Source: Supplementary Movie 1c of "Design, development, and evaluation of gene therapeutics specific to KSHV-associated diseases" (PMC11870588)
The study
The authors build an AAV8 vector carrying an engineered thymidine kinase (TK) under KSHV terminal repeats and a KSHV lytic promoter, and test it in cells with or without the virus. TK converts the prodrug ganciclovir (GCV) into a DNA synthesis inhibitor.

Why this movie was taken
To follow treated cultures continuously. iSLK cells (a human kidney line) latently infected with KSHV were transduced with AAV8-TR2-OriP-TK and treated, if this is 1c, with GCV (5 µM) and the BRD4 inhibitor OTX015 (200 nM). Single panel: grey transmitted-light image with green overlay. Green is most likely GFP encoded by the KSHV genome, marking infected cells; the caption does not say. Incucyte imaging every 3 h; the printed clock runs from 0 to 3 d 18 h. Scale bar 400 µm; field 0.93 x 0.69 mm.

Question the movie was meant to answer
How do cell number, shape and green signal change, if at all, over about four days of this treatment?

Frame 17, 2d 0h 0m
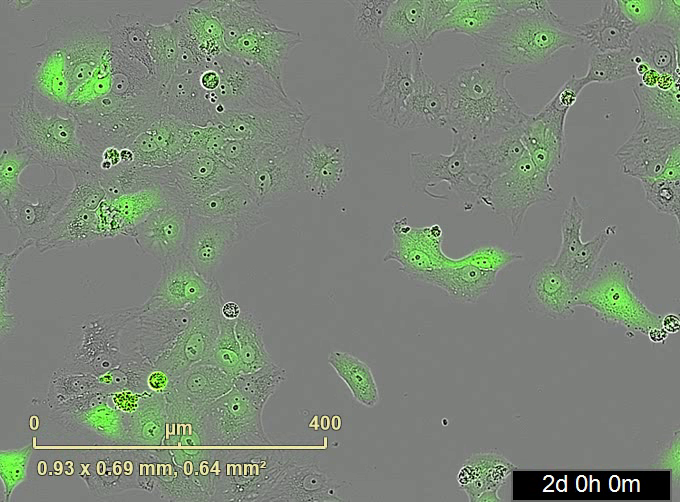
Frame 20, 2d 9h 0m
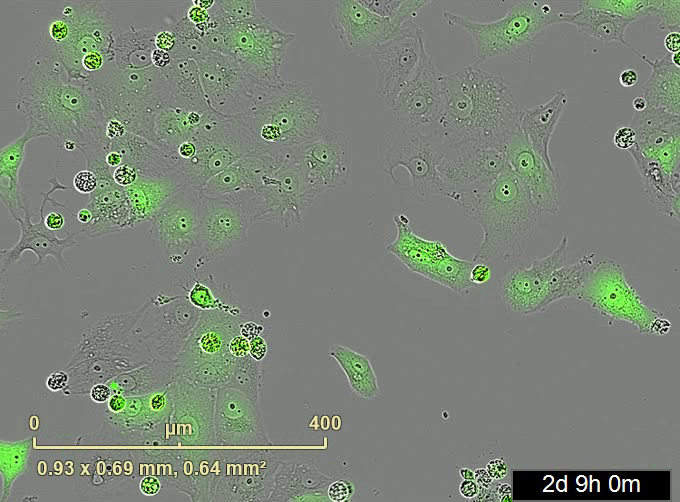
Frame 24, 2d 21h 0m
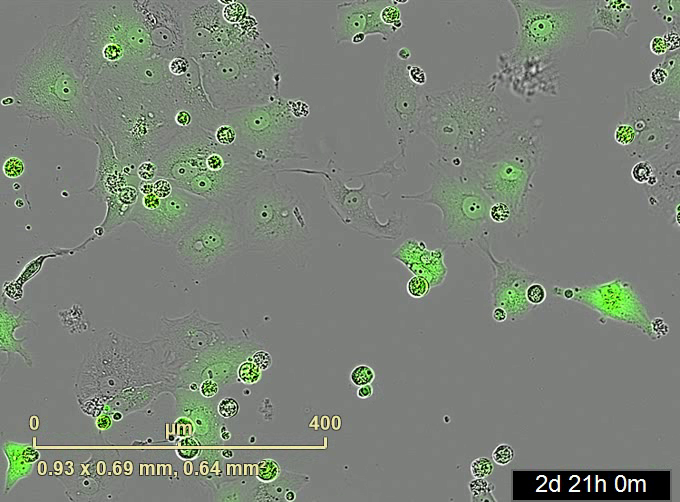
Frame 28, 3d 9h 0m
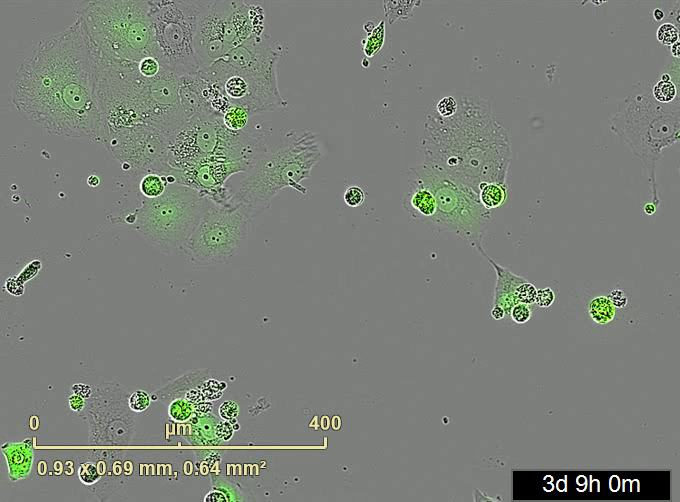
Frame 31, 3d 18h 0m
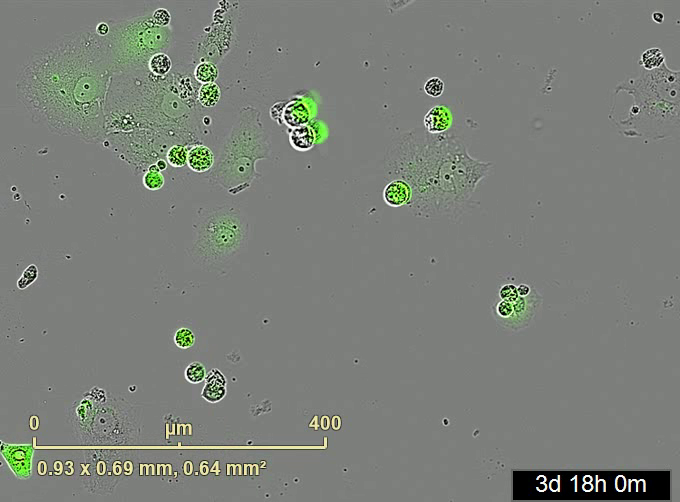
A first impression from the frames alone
A nearly GFP-negative survivor may take up GFP-bearing remains of its dead neighbours. Seen: when the brightest group collapses by 48 h, a small GFP-bright fragment with little or no phase halo stays on or in the nearly GFP-negative territory and keeps its GFP to about 72 h. Later, faint GFP puncta appear inside the outline of the dim survivor (about 78 h, again 87-90 h). A GFP-retaining corpse that sat as a haloed sphere at its margin through 87 h becomes irregular, loses its halo and lies over the cell at 90 h. Inference: this resembles non-professional efferocytosis, which epithelial cells are known to perform. If so, late GFP in a dim cell need not mean that cell expresses the viral reporter. Uptake would also be a route, besides gap junctions, for corpse material such as viral DNA, TK or drug nucleotides to reach cells with little or no virus. Fragments merely lying on top would look similar.

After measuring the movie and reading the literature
Dim cells may hold scraps of dead neighbours
In a drug-killed culture, one bright scrap of a dying cell stayed beside the nucleus of one dim neighbour and moved with it for about 18 hours, which fits the known habit of tissue cells of binding or eating dead neighbours, although the movie cannot show that the scrap was inside.

The decisive test cannot be run: nothing in these movies separates a scrap inside a cell from one on top. What follows concerns one fragment and one carrier cell.

Dying cells here leave GFP-filled corpses among a few broad survivors. The brightest group fills the lower-left island until 45 h; at 48 h it has collapsed and a small bright scrap lies where its edge had been. The scrap stays bright to 72 h. From 51 to 69 h it steps with the nucleus of one dim cell (r = 0.96, six steps, permutation p = 0.0014), 14-18 um away. Two neighbouring nuclei do worse (r = 0.18 and 0.60), and two haloed corpses at the margin of the later survivor do not track its nucleus (r = -0.07 and -0.31). So the scrap is probably bound to that cell, or inside it. The link is not rigid: the offset drifts, and the distance jumps to 32 um at 72 h. The carrier was also picked after seeing the movie.

The first reader merged two cells. The carrier is gone by 75 h, replaced by a partly green sphere, and probably died. The cell alive at 90 h is another one. Its late 'puncta' are weak patches: colour is stored in coarse blocks, and the dots are phase granules tinted by a blur. Patches that weak occur in living dim cells, mock included. At 90 h the marginal corpse becomes two-lobed but keeps most of its halo, and no later image exists.

Two further sightings are suggestive only. A perinuclear patch appears within 3 h in another dim cell and fades over 9 h, but its co-movement is not significant (p = 0.33). A granular corpse in media-3 looks rimmed over living cells, but moves with two nuclei alike. Mock showed none, with few corpses to eat.

My reading is ordinary non-professional efferocytosis, or its binding step; internalisation of the main scrap is about even, because GFP bright for 20 h is not what an acid phagosome predicts (established knowledge).

The source paper invokes released drug or gap junctions, and the passages and figures viewed show no engulfment. The biology is known: 21 of 21 normal cell lines engulf dead cells, and engulfed apoptotic vesicles are already named as a route for phosphorylated ganciclovir. What is left is a caution: a bright GFP spot on a dim cell need not be its own. Transfer of KSHV DNA, TK or drug is untested.

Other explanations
1. Scrap stuck on top of, beneath or between cells: about 45% for the fragment. For: persistent GFP, border position and contact with corpses at 69-72 h. A firmly tethered scrap would also co-move. Against: 2 of 2 loosely attached marginal corpses did not.
2. Retraction remnant fixed to the plastic: under 5%. Steps of 5-24 um with the nucleus exclude a fixed footprint.
3. The cell's own weak reporter or autofluorescence: unlikely for the 48-72 h body (place of origin, brightness); about 45% for the 78-90 h patches, since similar weak maxima occur in living dim cells of mock.
4. Corpse glow or chroma compression: explains the dots within the patches. Simple symmetric glow is disfavoured at 87-90 h, where cell-side green is 8.8 and 7.1 against 2.7 and 2.5 on the far side; at 78 h a small weakly green haloed body is nearby.
5. Entosis with a live inner cell: possible for the media-3 body; its granular look fits a corpse better.
6. Shared local tissue motion: the GFP-medium neighbour gives r = 0.60, so some of the co-movement is collective.

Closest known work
Nearest, opened in passages: PMC6695441. 21 of 21 normal cell lines engulf dead cells, kidney-derived ones at 1.7-7%. Same process; differs in added necrotic prey and no virus or suicide gene.
PMC5142513 (passages): says phosphorylated GCV may reach neighbours 'by engulfment of apoptotic vesicles or via gap junctions', so the drug route is already in print as an idea. It also shows HSV-encoded eGFP passing between cells by nanotubes. HSV and mesothelioma, not KSHV.
PMC3344932 (passages): fibroblasts engulf apoptotic HPV-positive cells and HPV DNA reaches some nuclei; cites EBV DNA transfer by apoptotic bodies. No DNA evidence here.
PMC1080125 (passages): HSV-tk/GCV bystander effect via gap junctions and apoptosis; engulfment not found in the passages.
Abstracts only: PMC9632905 (senescent tumour cells engulf neighbours), PMC10837083 (efferocytosis of infected epithelial cells), PMC12282190 (apoptotic bodies spread ASFV).
Left as new: only that one such event is seen in a KSHV/TK/GCV culture. One search found no KSHV corpse-uptake paper, a limited search.

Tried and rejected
Two automatic searches for small low-halo green spots mostly returned parts of bright cells and ordinary weak perinuclear GFP. They recovered the fragment and the second patch but cannot count events; a check output for media-3 and media-5 was truncated. Co-movement of the second patch (p = 0.33) and of the media-3 body (r = 0.83 and 0.75 for two nuclei) did not support assignment to one cell. The a check control quadrant was contaminated by a GFP-medium neighbour and dropped. The single-pixel ring maximum in a check was replaced by an azimuthal mean. A 2-point corpse-to-carrier test in a check is meaningless and not used. Late granules as resolved phagosomes: rejected, colour is block-resolved. Media-5 vacuoles as engulfed corpses: not accepted, mostly clear.

